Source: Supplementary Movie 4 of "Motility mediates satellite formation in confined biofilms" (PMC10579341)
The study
The authors embed single Escherichia coli cells (MG1655 wild type or mutants lacking surface structures) in agarose gels of different densities, let each grow into a three-dimensional colony, and ask how surface structures and gel density affect colony shape and expansion.

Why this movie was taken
It is one of five time-lapses of growing colonies, complementing single-time-point confocal stacks. The cells carry a plasmid for IPTG-induced yellow fluorescent protein, shown in yellow, so the signal marks the bacteria. Imaging was wide-field fluorescence (not confocal) on an inverted microscope with a 20x air objective, so out-of-focus light is included. Single panel, 14 frames, one every 50 min, so about 11 h in total if no frames are skipped. No clock or scale bar is visible in the first and last frames. The strain, growth medium and gel density are not stated for this movie; wild type in about 0.3% agarose is likely but unconfirmed.

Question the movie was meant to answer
How do the size, outline and surroundings of a gel-embedded colony change over time, if at all?

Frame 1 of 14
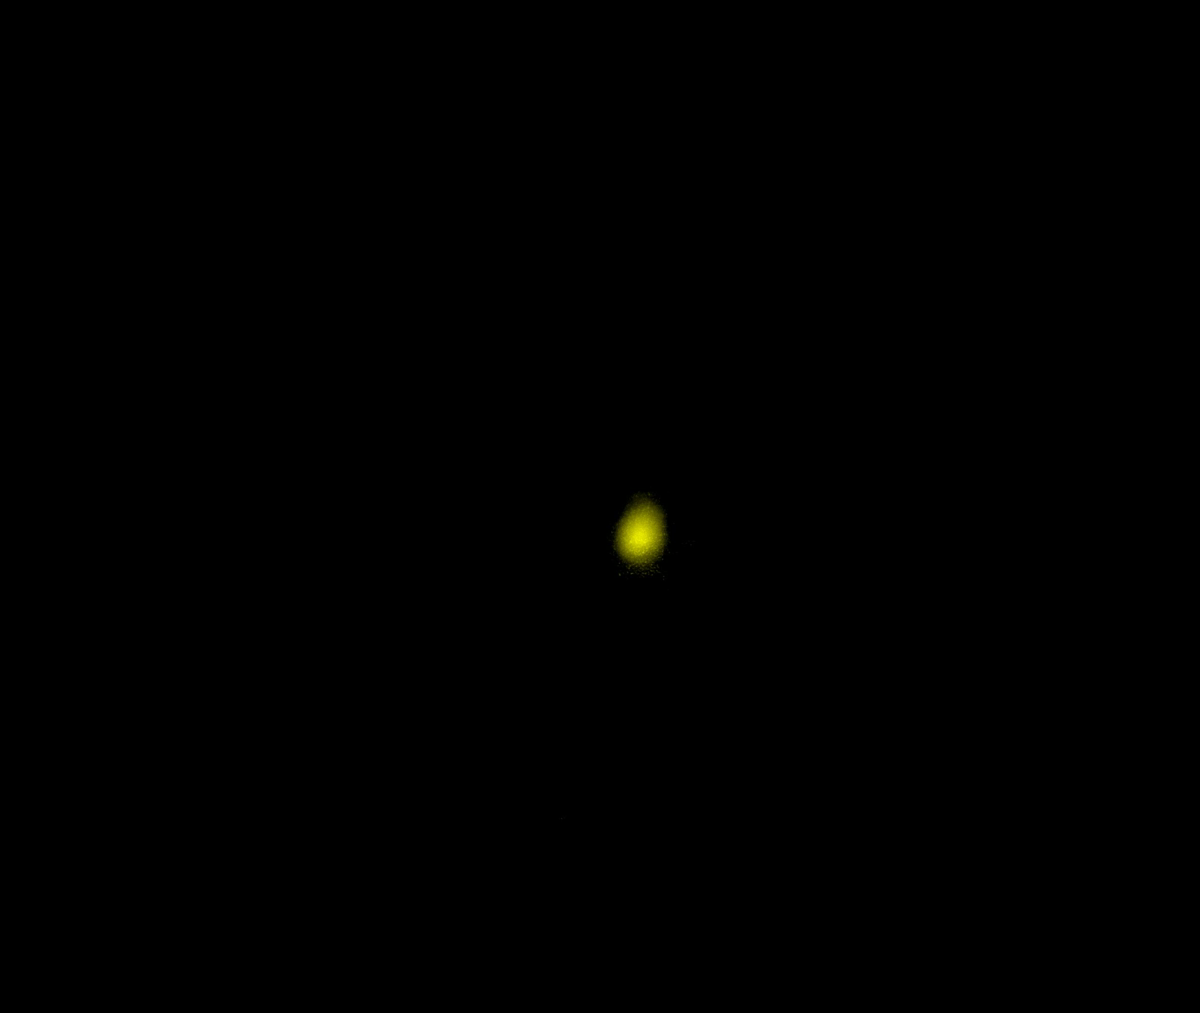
A single E. coli cell trapped in the agarose has already divided many times, and its descendants form one compact, egg-shaped colony. Each rod elongates and splits in two, so the daughters must either push the gel mesh aside or move through its pores. In dense gels growth is known to press against an elastic, breakable matrix, which can favour lens-like or elongated shapes. In soft gels near 0.3% agarose, flagellated cells can swim through the pores and leave the colony. Fimbriae and other adhesins can hold siblings together, while nutrients and oxygen diffuse in from outside and may come to limit the interior. The experiment sets growth, adhesion and motility against gel resistance, and the outline over time should show which dominates.

Here the colony is longer than it is wide, perhaps because the gel yielded more easily along one axis. YFP reports where the bacteria are; its central peak mainly reflects more cells stacked through the depth, since wide-field light sums them, rather than stronger expression there. Faint specks fringe the colony, mostly at one end. They could be a few cells outside the packed mass, but at this magnification could equally be blurred light near the detection threshold. No bright halo surrounds the colony, but the display sets the dim background to zero, so sparse cells that had already left would not show.

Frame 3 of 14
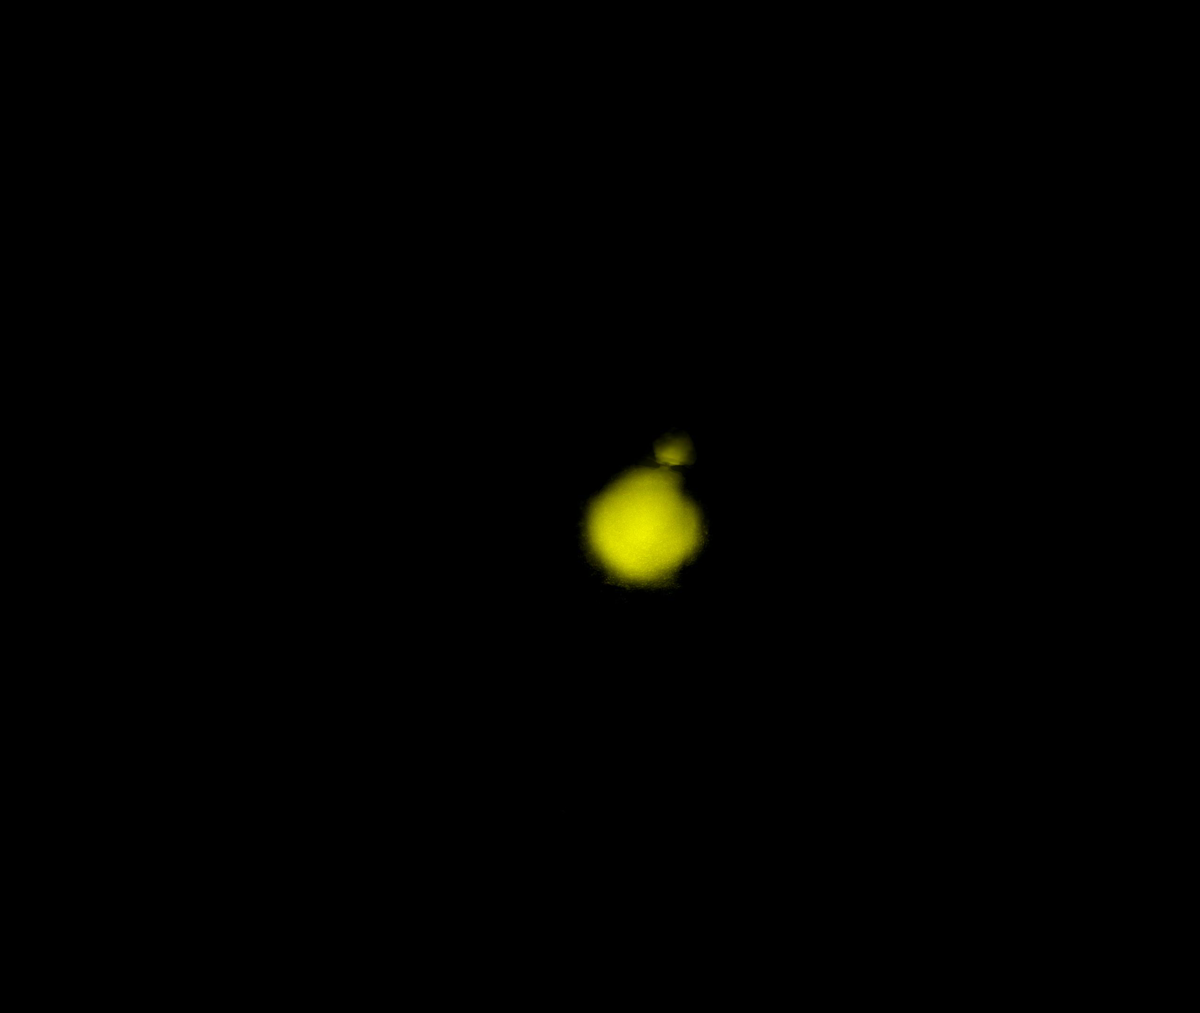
The colony is still growing fast and is no longer a smooth egg. Over about 100 min its main body has become a little more than twice as wide and nearly round, so division is displacing gel on all sides. Its volume rose perhaps tenfold if depth kept pace, a doubling roughly every half hour, though blur and detection threshold make this rough.

The new event is a side lobe off the colony's former narrow end, not detectable one frame earlier. Growth from one escaped cell could hardly fill it within 50 min. Either many bacteria moved there, squeezed through a local crack or swimming into a weak spot, or a thin group had been building up too dim to pass the display's black level. The lobe's sharp, straight base and thin neck should not be read as a fracture face. Wide-field blur cannot end so abruptly, and a companion movie shows a similarly cut-off lobe just when its dim background is removed, where a faint continuous wisp had been visible before. The lobe is therefore probably broadly continuous with the colony already. It lies off the egg's narrow end, so the gel there may have yielded more easily. Elsewhere the edge remains compact, so breakout is local so far.

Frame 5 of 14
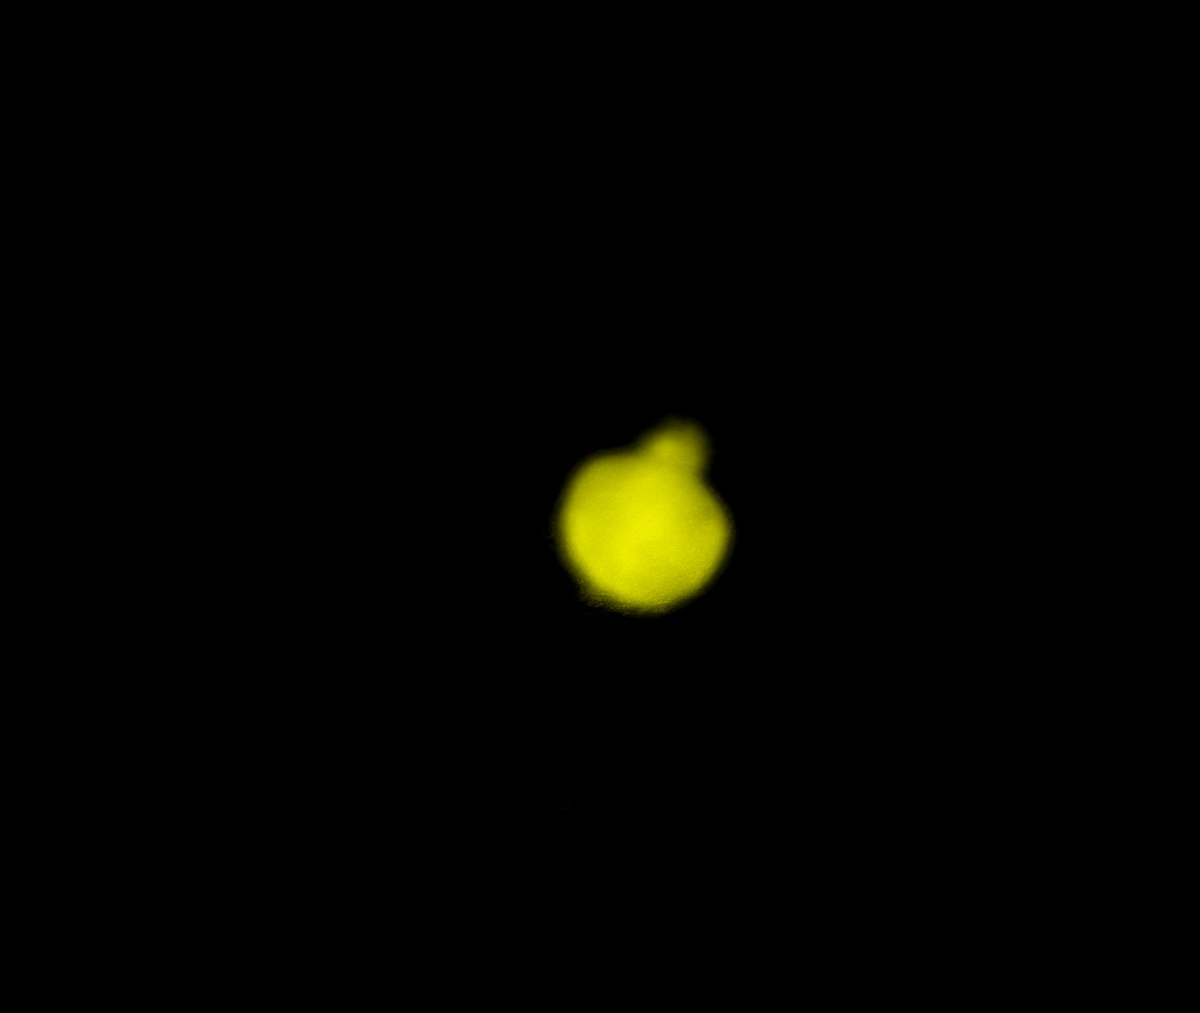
The colony is still expanding in nearly every direction and remains packed, and it is absorbing its side lobe rather than shedding it. The main body widened about 1.5-fold in 100 min, roughly threefold in volume if depth kept pace. The width gained is only slightly less than in the previous 100 min, so the edge advances fairly steadily while the relative growth rate falls. That would fit division concentrated in a well-fed outer layer as nutrients or oxygen run short inside. Soft-agar E. coli colonies are reported to expand linearly for that reason (PMC10958774), although YFP here cannot show which cells divide.

A wide bridge of bacteria now joins lobe and body. How fast it formed is uncertain, because the frame between keeps dim light that the other frames discard, and it already shows lobe and body as continuous. The lobe is fuller, but its tip has advanced less than the main body's sides, so the breakout has not become a sustained escape route. Growth pressure probably opened the gel there, though swimming cells could have helped fill it.

That same intermediate frame gives the best view of the surroundings. The glow falls to the gel background close to the colony edge, with no broad halo of swimmers. The granular fringe opposite the lobe hugs the edge; the gel on that side has a similar grain, so it may be colony light scattered by the gel rather than loose cells.

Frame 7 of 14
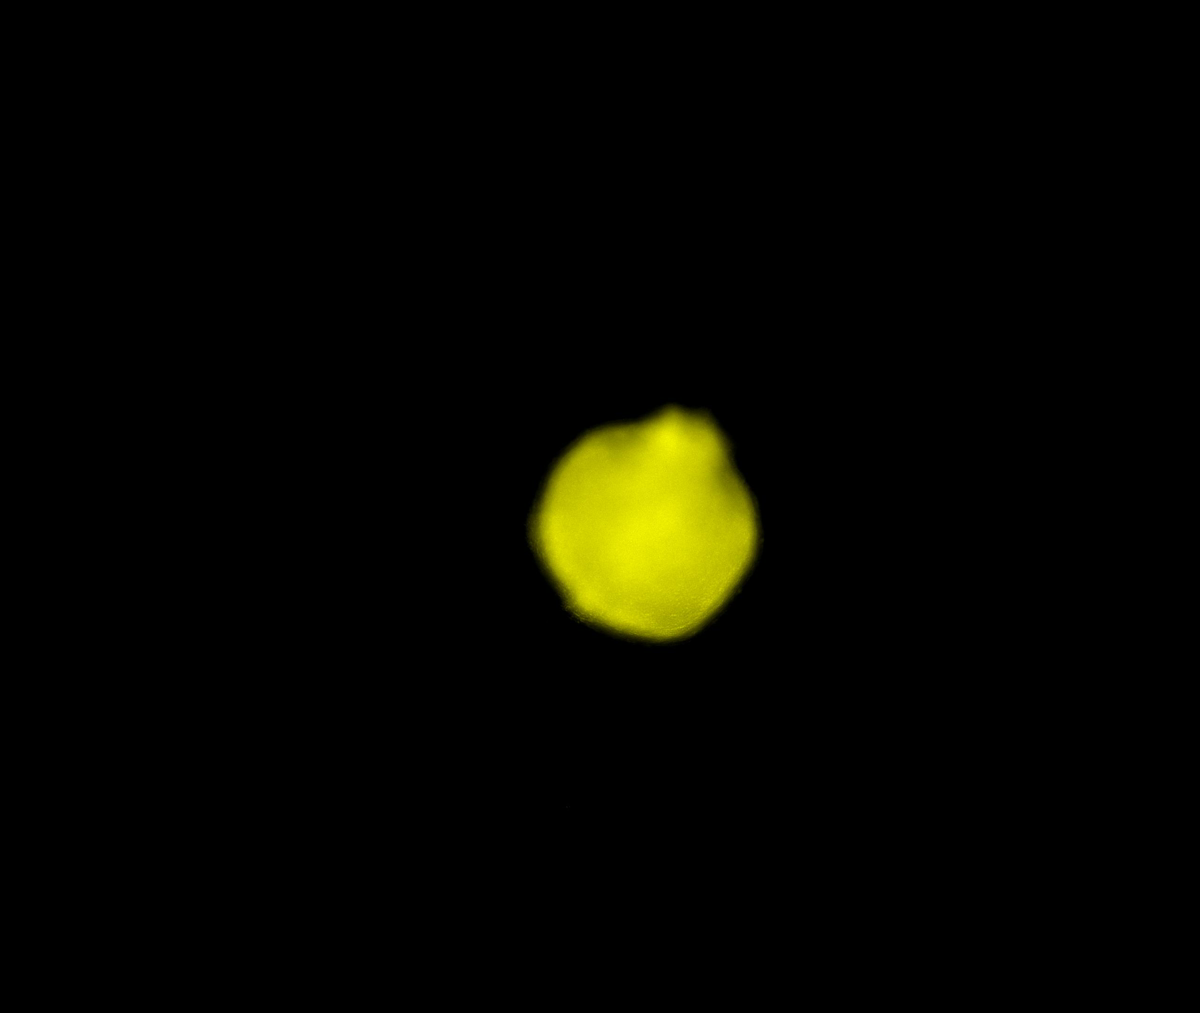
The colony keeps growing as one packed mass, and its body is now engulfing the base of the breakout. Its width rose about 1.3-fold in 100 min, roughly doubling volume if depth kept pace. The edge still advances by about the same distance per interval, which again suits growth fed mainly by an outer layer, though gel resistance could also slow it.

The lobe's tip moved only about half to three-quarters as far as the body's flanks, while the lobe spread sideways and its notches filled, leaving a broad shoulder. Its tip should be at least as well fed, so nutrients alone do not explain the lag. Probably the initial opening relieved local pressure, and later growth filled it sideways or in depth.

The far edge has overtaken most of its granular fringe, and the outline there is slightly angular, perhaps because the gel yields unevenly. No spreading halo appears, although sparse swimmers could be too dim to see beside so bright a colony.

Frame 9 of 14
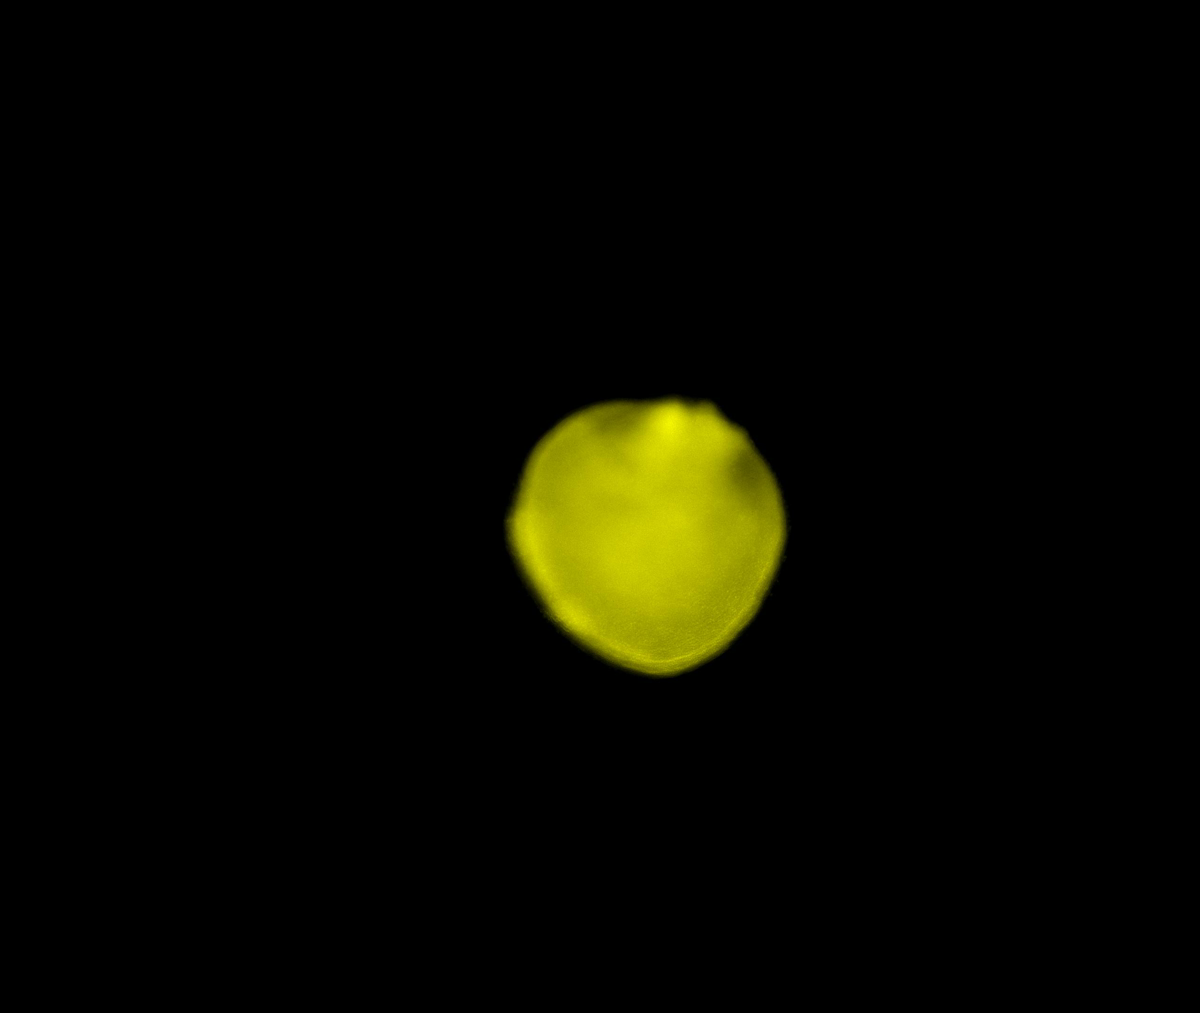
The colony has nearly swallowed its breakout, and growth elsewhere still pushes the packed edge outward. Its width rose about 1.23-fold in 100 min, nearly doubling volume if depth kept pace, with a similar edge advance per interval to before. The lobe's tip moved only about a third as far as the typical edge, while the neighbouring shoulders rose almost level with it, so the early opening gave no lasting advantage. The opposite end advanced most and now tapers, probably because the gel yields unevenly.

The former lobe has nevertheless become the brightest part of the colony, overtaking the centre during this interval. Its cells may be stacked more deeply there, or may lie closer to food and oxygen and so make and mature more YFP; one projected view cannot separate these. Dim patches flanking it now lie inside the outline. The body may have closed around its old notches, leaving thinner cell layers or trapped gel.

YFP has also become relatively brighter along the lower rim than in the tissue just inside it, although a uniformly filled ball should look brightest mid-way. Active cells may be concentrated near the surface, or poor oxygen may limit YFP maturation inside; light scattering and display scaling could contribute. No bright halo lies beyond the edge, so dispersal still is not evident.

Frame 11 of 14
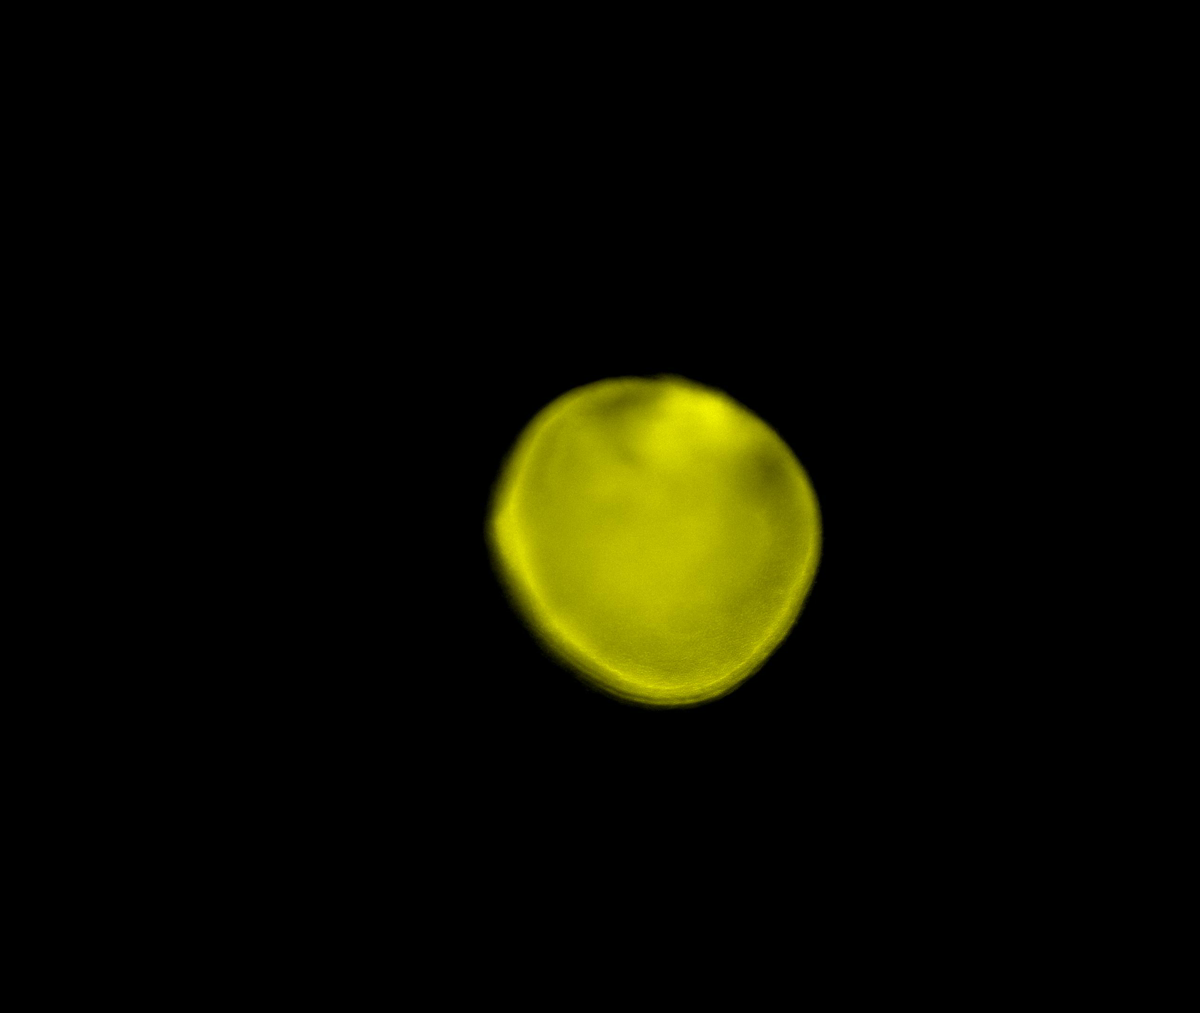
The colony has merged its former breakout into one nearly smooth outline and keeps expanding as a packed mass. Its width rose about 1.2-fold in 100 min, or roughly 1.7-fold in volume if depth kept pace. The edge on average advances at a similar pace, so relative growth continues to slow. The advance is lopsided, however. One lateral flank gained nearly twice as much ground as the opposite one, and it is mainly this flank that filled out beside the tapered end. The gel or nutrient supply may differ between sides, although sideways drift of the sample could exaggerate this. A small lateral corner persists on the slower side.

The edge over the old breakout now keeps nearly the average pace, and its YFP patch remains the brightest region as the centre dims relative to it. The dim patches flanking it were not simply buried where they lay: they moved outward almost in proportion to the colony. Growth beneath or around them probably carries them along, so expansion is not just cells added at the outermost surface.

The YFP-rich rim now follows more of the perimeter, with nested bands at the lower edge. These could be sheets of cells pushed into split gel, or edges at different depths overlapping in wide-field light. A faint fringe stayed close to the edge midway through the interval, and no lasting spread of cells follows.

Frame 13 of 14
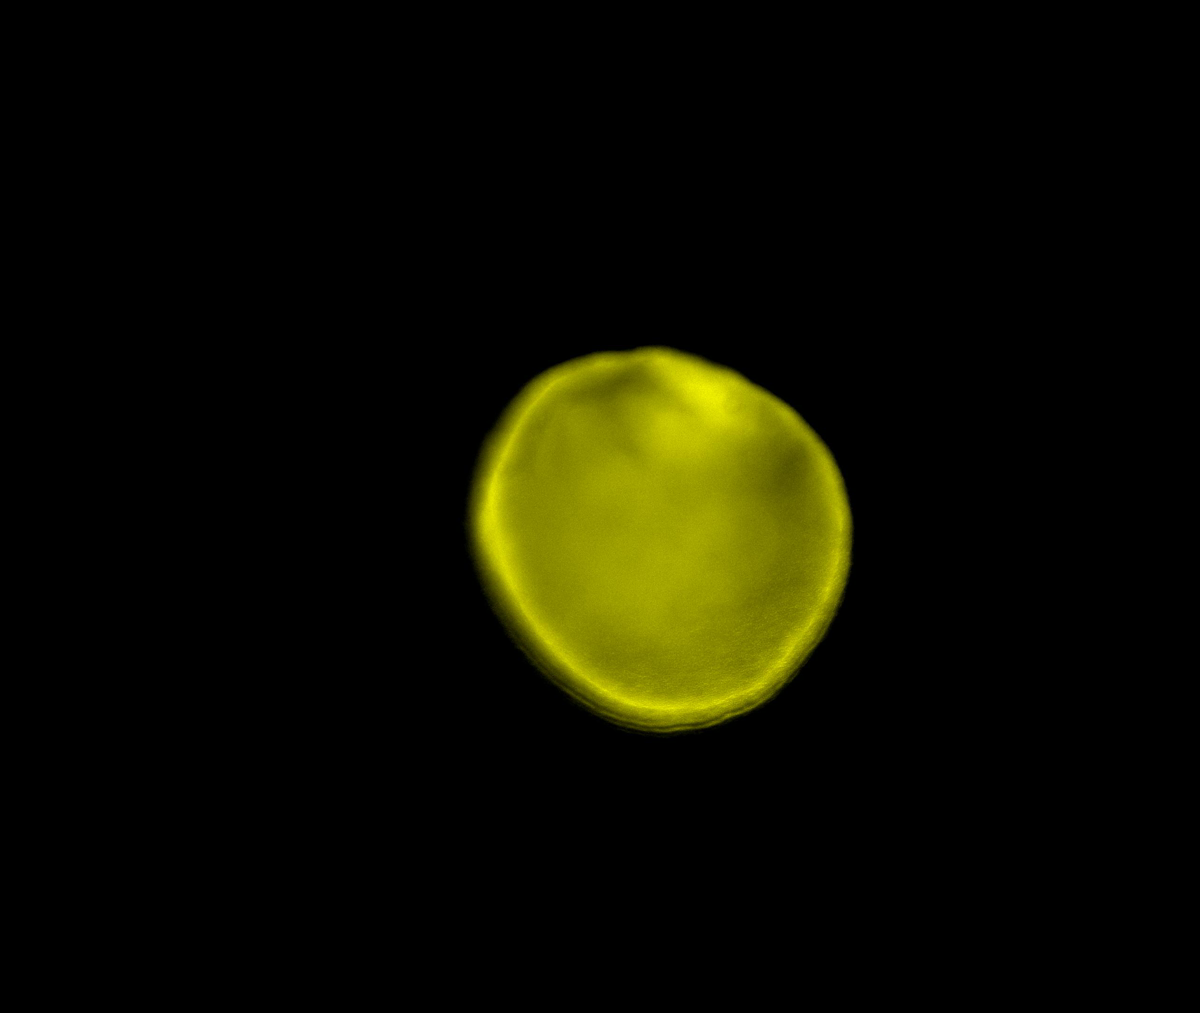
The colony is still growing as a packed, roughly round mass, and its relative growth keeps slowing. It became about 1.15-fold wider in 100 min, roughly 1.5-fold in volume if depth kept pace, while its edge on average advanced nearly as far as before. Growth stays lopsided, with one lateral flank advancing well ahead of the opposite one unless the sample also drifted. The lateral corner has largely rounded off, mainly because the edge on its breakout side caught up, so any easier yielding of the gel there was temporary. A low bump and shallow notch remain beside the old breakout, whose edge now keeps pace with the rest.

YFP now forms a more continuous rim while the centre looks dimmer relative to it, strengthening the case for less active cells or oxygen-limited YFP maturation inside, though scattering and display black level still count. The old breakout is the exception, staying nearly 1.5 times as bright as the centre well inside the outline.

The nested bands at the lower edge became sharper and travelled outward with it. They are therefore not cracks fixed in place. Cell sheets that keep splitting the gel at the front would fit, but so would overlapping or refracting colony edges at different depths, which would move with the surface too. The gel beyond shows no bright halo, so dispersal is still not evident.

